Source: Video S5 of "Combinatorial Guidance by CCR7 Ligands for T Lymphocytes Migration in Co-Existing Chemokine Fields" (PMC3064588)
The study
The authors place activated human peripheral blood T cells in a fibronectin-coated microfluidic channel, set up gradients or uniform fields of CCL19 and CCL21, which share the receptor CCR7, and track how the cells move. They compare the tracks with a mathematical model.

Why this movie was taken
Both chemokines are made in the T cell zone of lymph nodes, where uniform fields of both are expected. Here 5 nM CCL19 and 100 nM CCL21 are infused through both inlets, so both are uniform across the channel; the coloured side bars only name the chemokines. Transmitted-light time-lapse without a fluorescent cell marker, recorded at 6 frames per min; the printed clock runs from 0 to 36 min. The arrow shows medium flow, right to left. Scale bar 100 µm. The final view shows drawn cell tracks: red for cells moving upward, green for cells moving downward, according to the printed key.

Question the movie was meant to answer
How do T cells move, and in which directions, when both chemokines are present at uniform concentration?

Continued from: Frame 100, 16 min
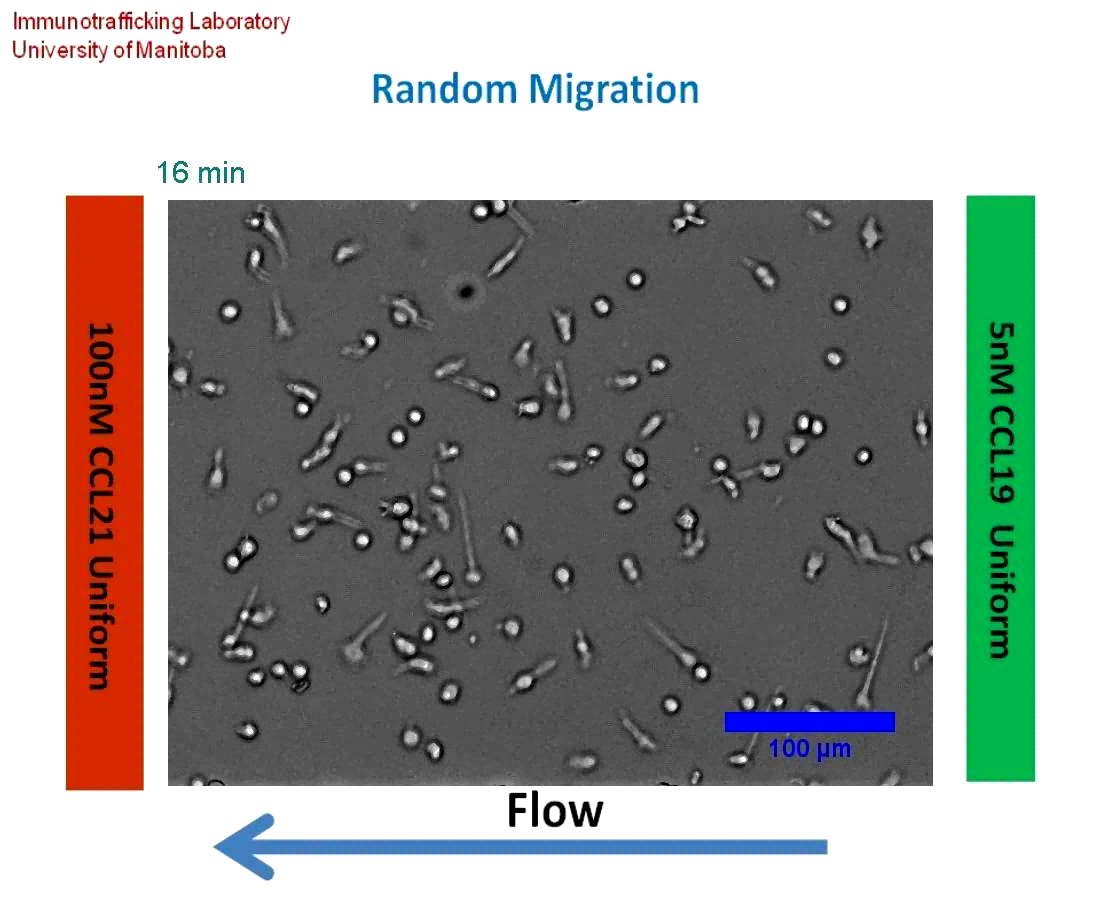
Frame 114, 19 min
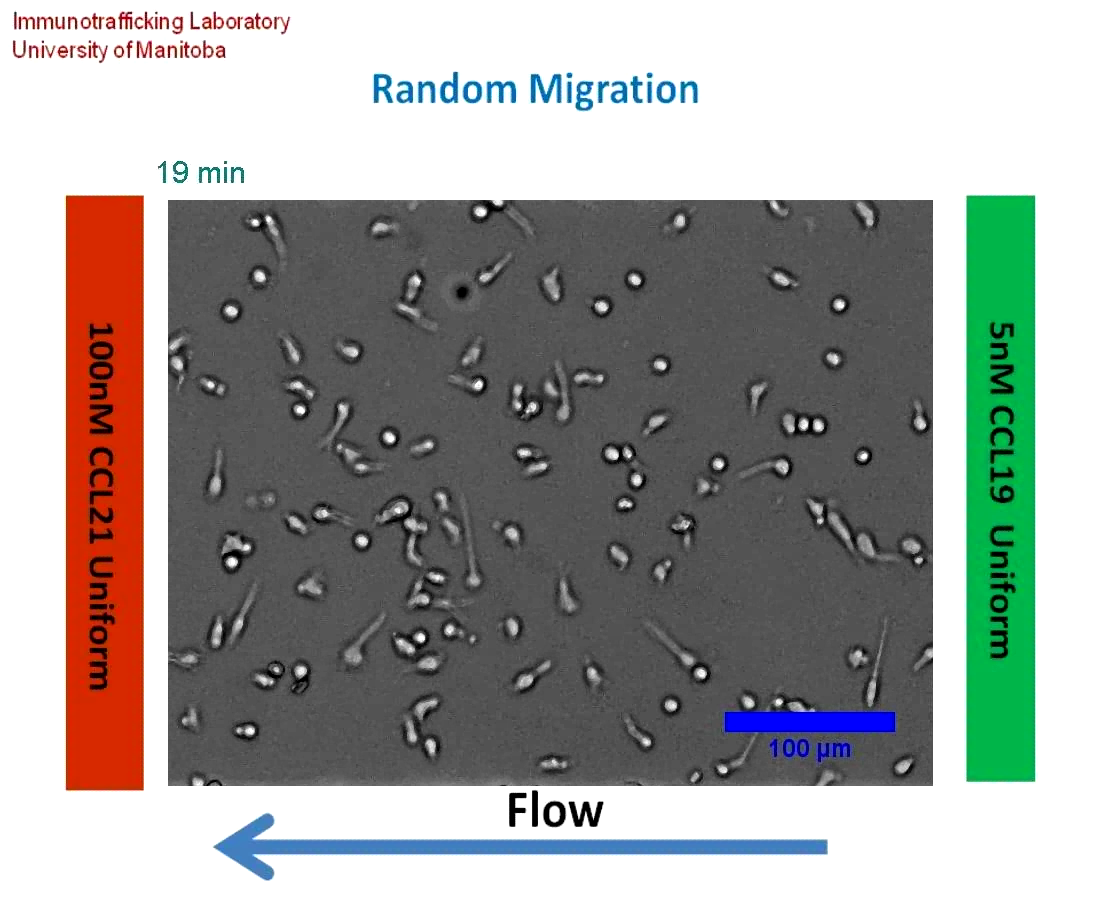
The T cells still steer individually, and opposing journeys again have similar speeds. At lower left, one cell leaves a tailed neighbour and travels about 30 µm obliquely upstream (roughly 13 µm/min), while near the centre two cells head downstream and the rear one catches up with the other. Above them, another crosses the flow by about 20 µm. Similar progress with and against flow fits self-powered crawling better than drag.

Polarity also forms anew. Right of the longest cell, a long-stationary round cell spreads and draws out into a tapered form in about a minute. CCR7 stimulation had been constant, so probably internal actin and myosin fluctuations broke its symmetry.

At upper left, a tailed cell quickly retracts its tail, then keeps advancing across the flow, consistent with rear release. Several isolated round cells vanish early on, probably carried off by flow, while the longest cell remains anchored.

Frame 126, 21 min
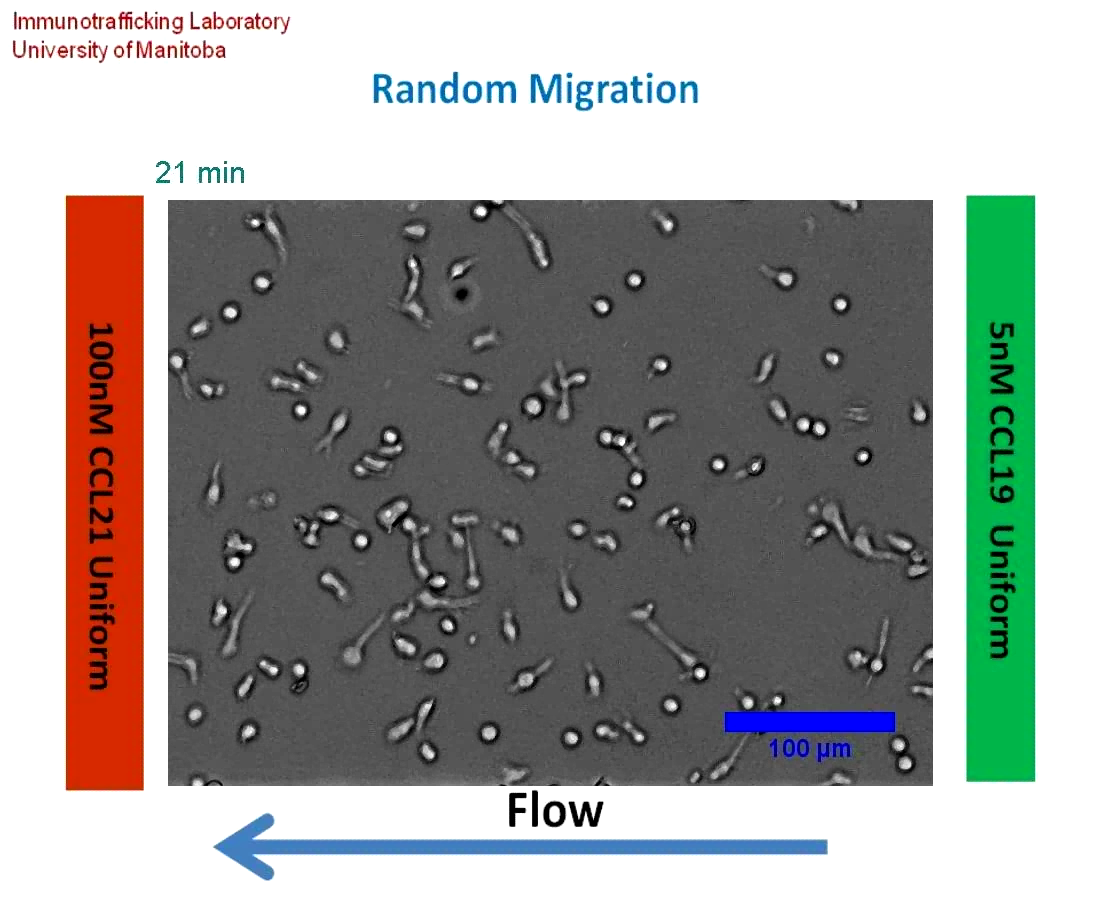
The T cells still crawl independently, while some stretched cells shift load between their two ends. In the right half, a body drawn out upstream retreats roughly 15 µm downstream toward its extension. Lower down, another body advances a similar distance across the flow as its strand shortens toward a fixed tip, leaving a thin thread behind. Either the extensions are fronts pulling bodies forward, or stuck tails recoil through myosin contraction; shape alone cannot decide.

Elsewhere, bound strands become meeting places. A small cell crawls about 25 µm across the flow and spreads a broad foot at the free end of the long strand in the lower right, which itself stays still. At the top, a separate cell crosses the flow by about 20 µm and touches the tip of a round cell's strand. These may be chance encounters at this density.

A cell leaves the central knot and travels about 25–30 µm obliquely downstream, whereas a lobed cell at lower left narrows to one axis and moves slightly upstream. Mixed headings persist. The longest cell's round end remains anchored, but its strand looks shorter, with its far end now obscured by a crossing form.

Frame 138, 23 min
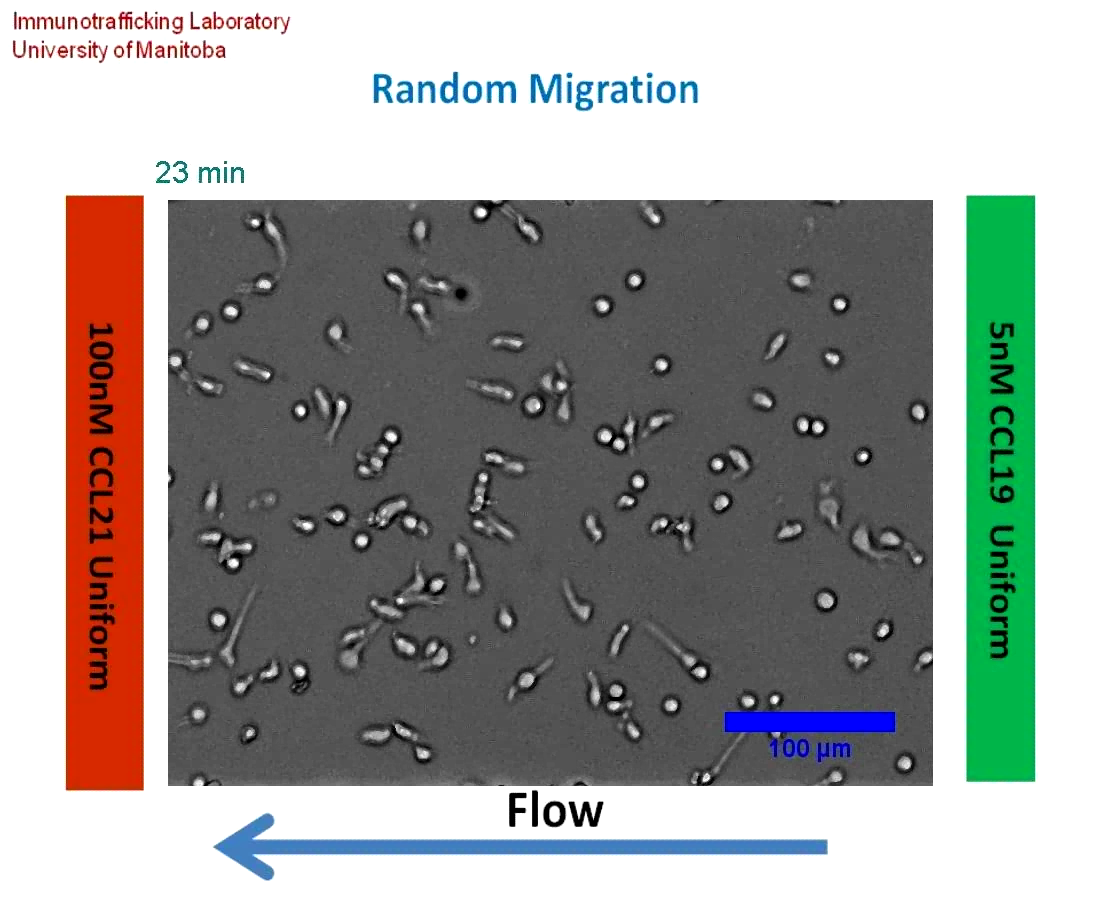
The T cells still migrate on independent headings, while two long-stretched cells largely end that state. At lower right, the body that had been moving across the flow completes the journey to the fixed tip of its strand, covering about 20 µm, draws in the thread behind it and rounds up within about a minute. Probably its rear adhesions gave way while the tip held, so the place of release decides where a stretched cell ends. The longest cell also draws in much of its strand, to about 20 µm, while its round end stays put.

Elsewhere, one cell crosses the flow by about 30 µm, leaving its neighbour; at upper left another moves some 20 µm downstream, while one right of it advances about 10 µm upstream. At the top, the cell that reached a round cell's strand keeps going about 12 µm across the flow, along that strand.

The cells that had met the ends of two other strands crawl off and leave thin strand ends behind, so contact did not hold them. Several round cells vanish and others appear, consistent with flow-driven exchange of weakly attached cells.

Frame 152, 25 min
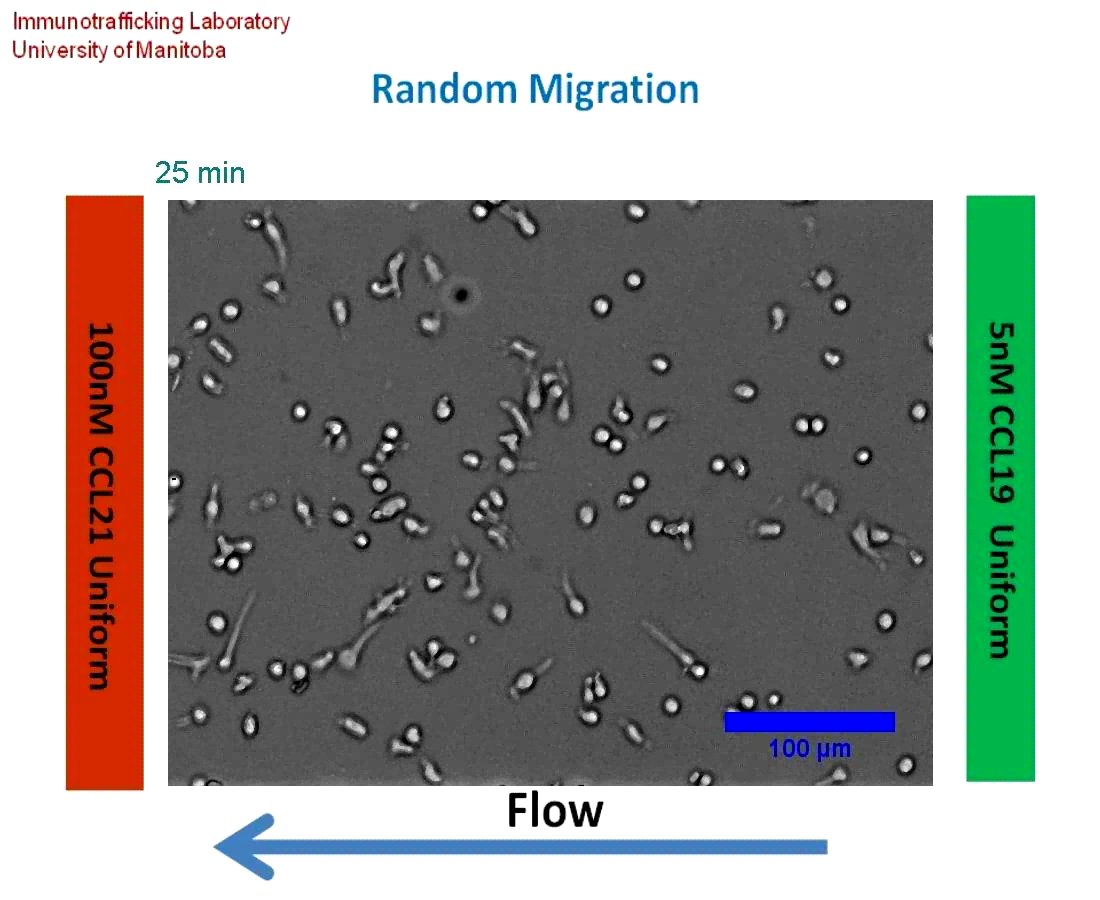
The T cells still migrate on independent headings, and one turns smoothly without rounding up. Near the centre, an elongated cell that had been heading almost straight upstream swings its axis by nearly 40 degrees toward the cross-flow direction while advancing about 20 µm past a round neighbour. Ligand is uniform, so probably its actin front drifted sideways without collapsing and the rear followed, although contact with that neighbour may have deflected it.

Elsewhere, one cell travels some 15–20 µm obliquely downstream at upper left; in the right half, one moves about 15 µm upstream while two others go a little over 10 µm downstream. An elongated central form resolves into two probable cells, one leaving downstream while its neighbour keeps an upstream tail.

At the lower edge, the bound end of a long strand (at least 35 µm) lets go within about 10 seconds. The freed strand swings to the downstream side, as flow drag would carry it, and is drawn into its round body over the next minute, while the body itself stays attached. Three other long strands persist, so rear release is not synchronised. Some round cells still come and go, fitting weak attachment.

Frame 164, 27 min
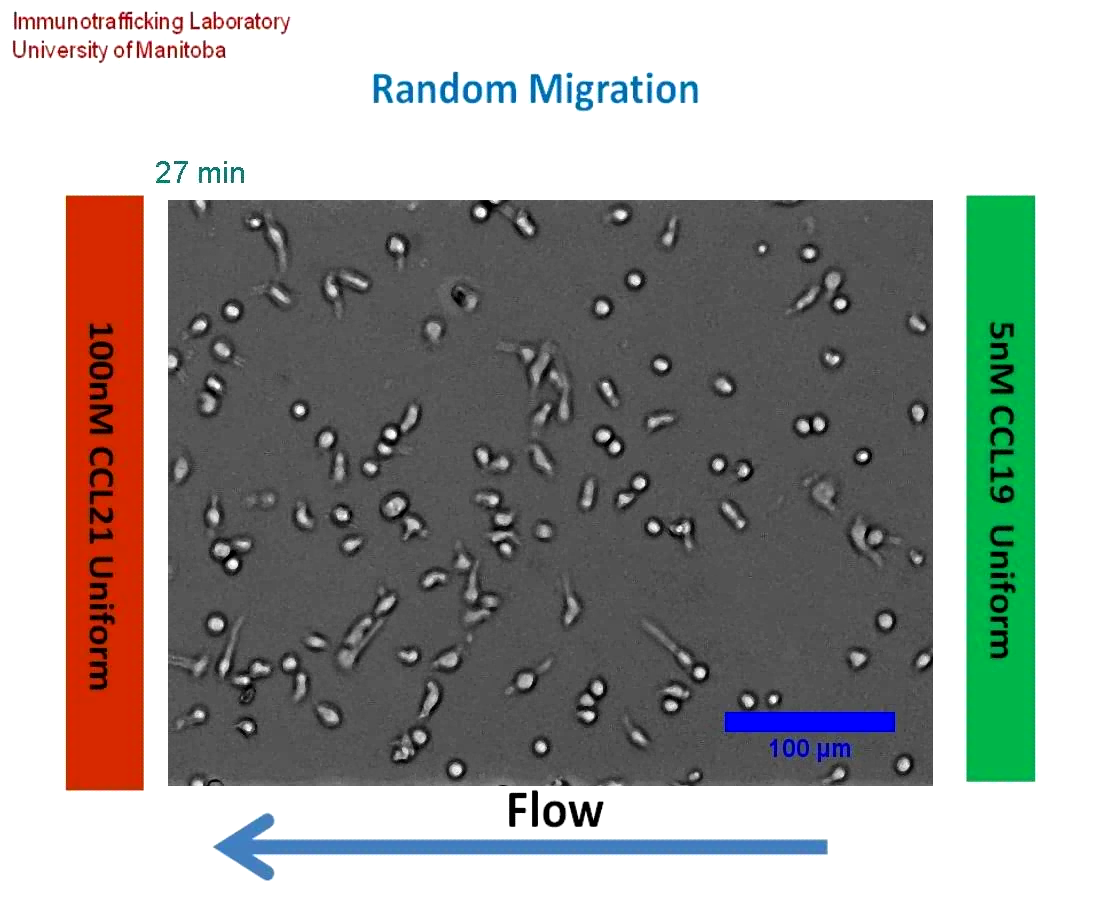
The T cells still migrate independently, and touching a neighbour does not give them a common heading. Below the centre, a small cluster disperses: one cell stays near its starting point, one leaves across the flow by about 20 µm, and one moves downstream. At upper left, the forked form resolves into two probable cells, one heading across the flow and the other some 15 µm downstream, where it meets another cell. These contacts probably involve weak adhesion that each cell's own actin front can overcome.

Single cells show the same mix. A central elongated cell travels about 25 µm across the flow (roughly 13 µm/min); in the right half, one moves about 20 µm obliquely upstream and another a similar distance downstream. An oval cell right of centre elongates across the flow, further evidence of polarisation without a gradient.

The long strand at lower left shortens gradually by about a third while its body stays put, suggesting slow adhesion release under contraction rather than sudden recoil. Some round cells still vanish, probably with the flow.

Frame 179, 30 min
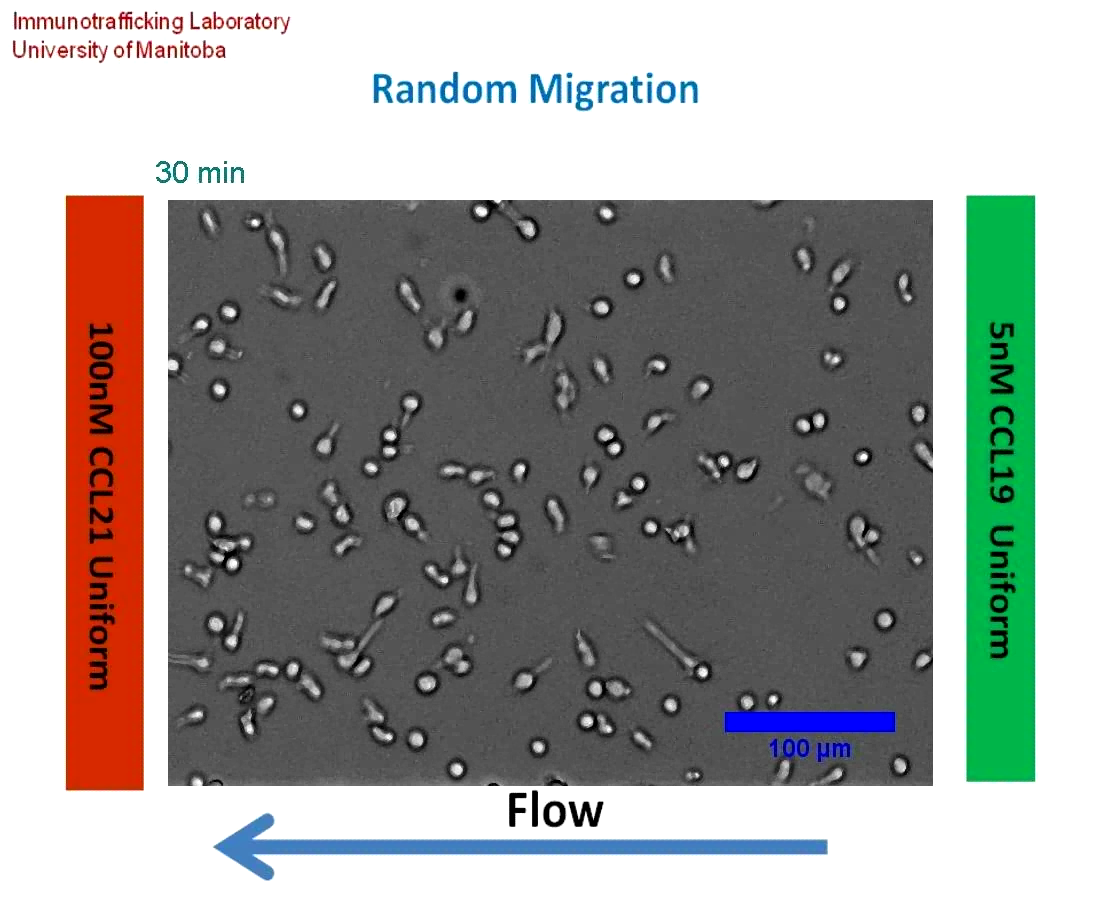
The T cells are still crawling on independent headings after about 30 minutes of constant ligand. Near the centre, two neighbours each cross the flow by about 30 µm: one advances steadily (roughly 13 µm/min), while the other makes most of its journey in about 1.5 minutes and then stalls behind a pair moving downstream. Just above, a cell leaves the upper-centre knot by some 20 µm in the opposite sense. These speeds match earlier ones, so any CCR7 desensitisation by CCL19 has not visibly stopped motility, though receptor levels are not measured here.

Polarity remains reversible. Low in the field, an elongated cell swings from across the flow to along it within about half a minute, then rounds up, probably as its front collapses.

At lower left, the strand's far end now holds while the body shifts about 10–15 µm toward it, suggesting that the body's own grip loosened. Nearby, a cell peels off another long strand, which stays in place, so that thicker form held more than one cell.

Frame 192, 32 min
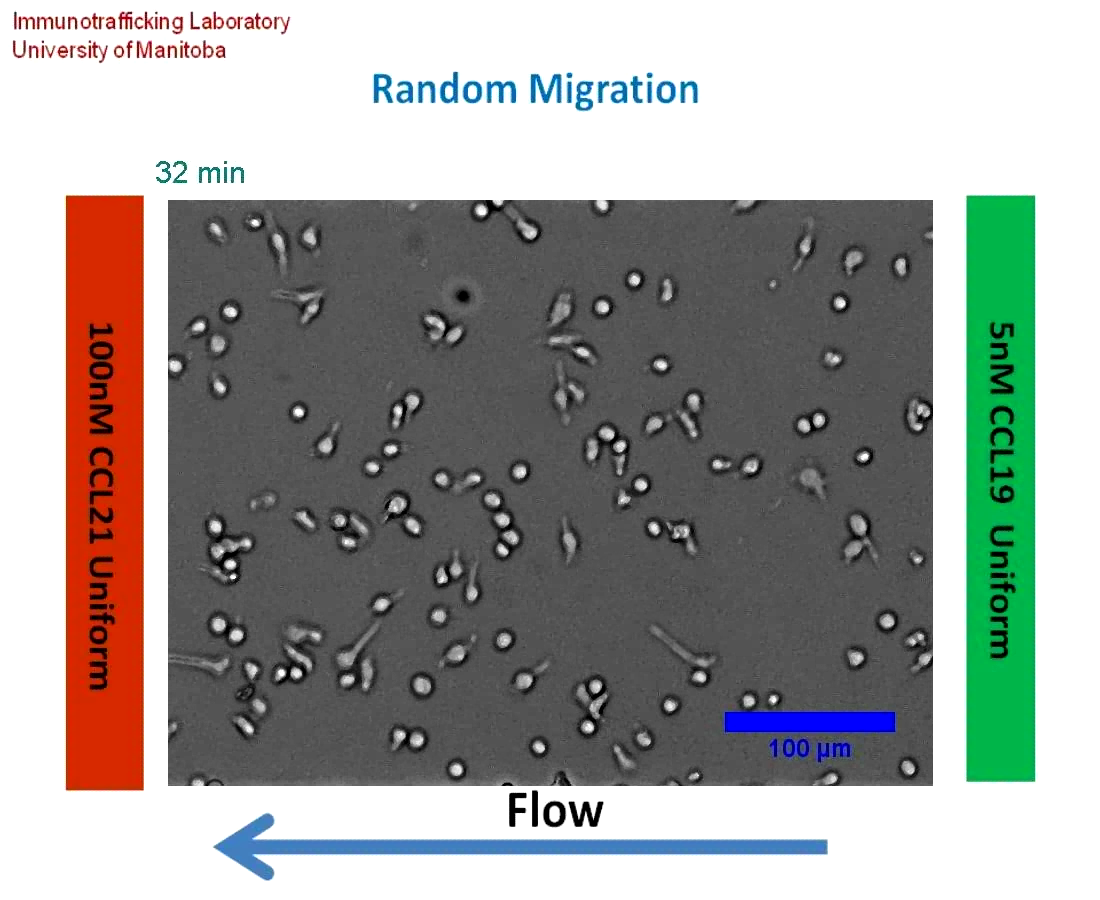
The T cells still head in different directions, and several journeys now end at another cell. At upper centre-left, one moves about 20 µm obliquely upstream and stops against a neighbour. Below the centre, an elongated cell crosses the flow by roughly 30 µm (about 15 µm/min) into a small cluster. A lower-left cell travels some 20 µm downstream as another crosses the flow and abuts it. Random encounters could explain these meetings at this density; attraction is not needed.

Left of centre, a round cell moves about 13 µm across the flow along a thin strand, elongates and joins the anchored body. It may have polarised and crawled, or the strand may have shortened and pulled it.

In the lower right, the body at the end of the long strand creeps several micrometres upstream past a round neighbour that stays put, and spreads a foot ahead of itself. The round form is therefore probably a separate, stationary cell, and this long-tethered cell can still protrude while its strand remains bound. Constant CCR7 ligand continues to permit motility without imposing a visible heading.

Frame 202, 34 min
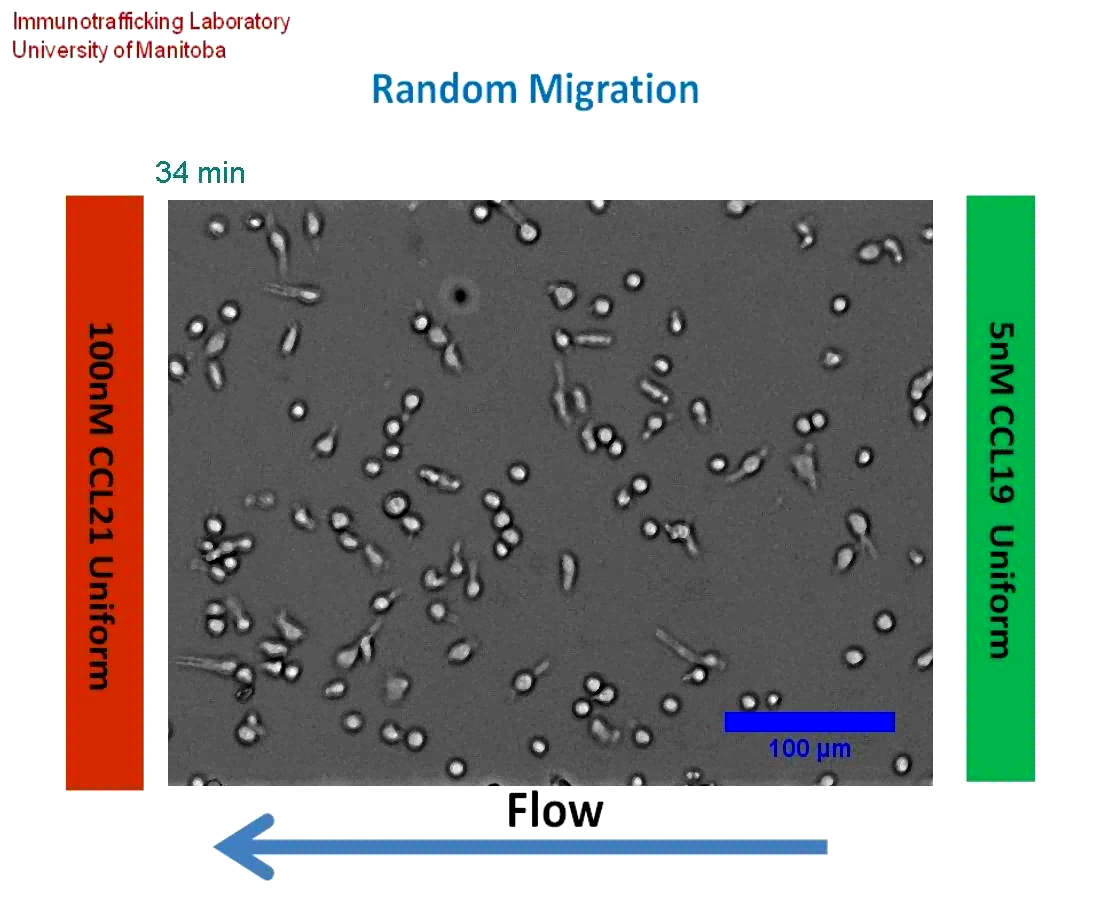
The T cells still leave contacts and start new journeys without a shared heading, near the end of the recording. The neighbour on the fork-tailed cell at upper left separates and travels about 20 µm across the flow, slightly downstream, while the tail stays put. Left of centre, an elongated cell leaves a small group by a similar distance obliquely upstream (roughly 10 µm/min). Right of centre, another goes nearly 25 µm obliquely downstream. Contacts therefore still delay rather than trap many cells.

Symmetry breaking also continues. Low in the field, an isolated round cell elongates within about a minute, spreads flat and shifts some 15 µm downstream. Internal actin fluctuations could start this under constant CCR7 ligand, although flow may have biased its direction.

Beside the anchored lower-left body, an elongated cell moves about 15 µm along the strand and across the flow. It may be following the strand, or only passing it. One round cell just upstream vanishes, probably with the flow.

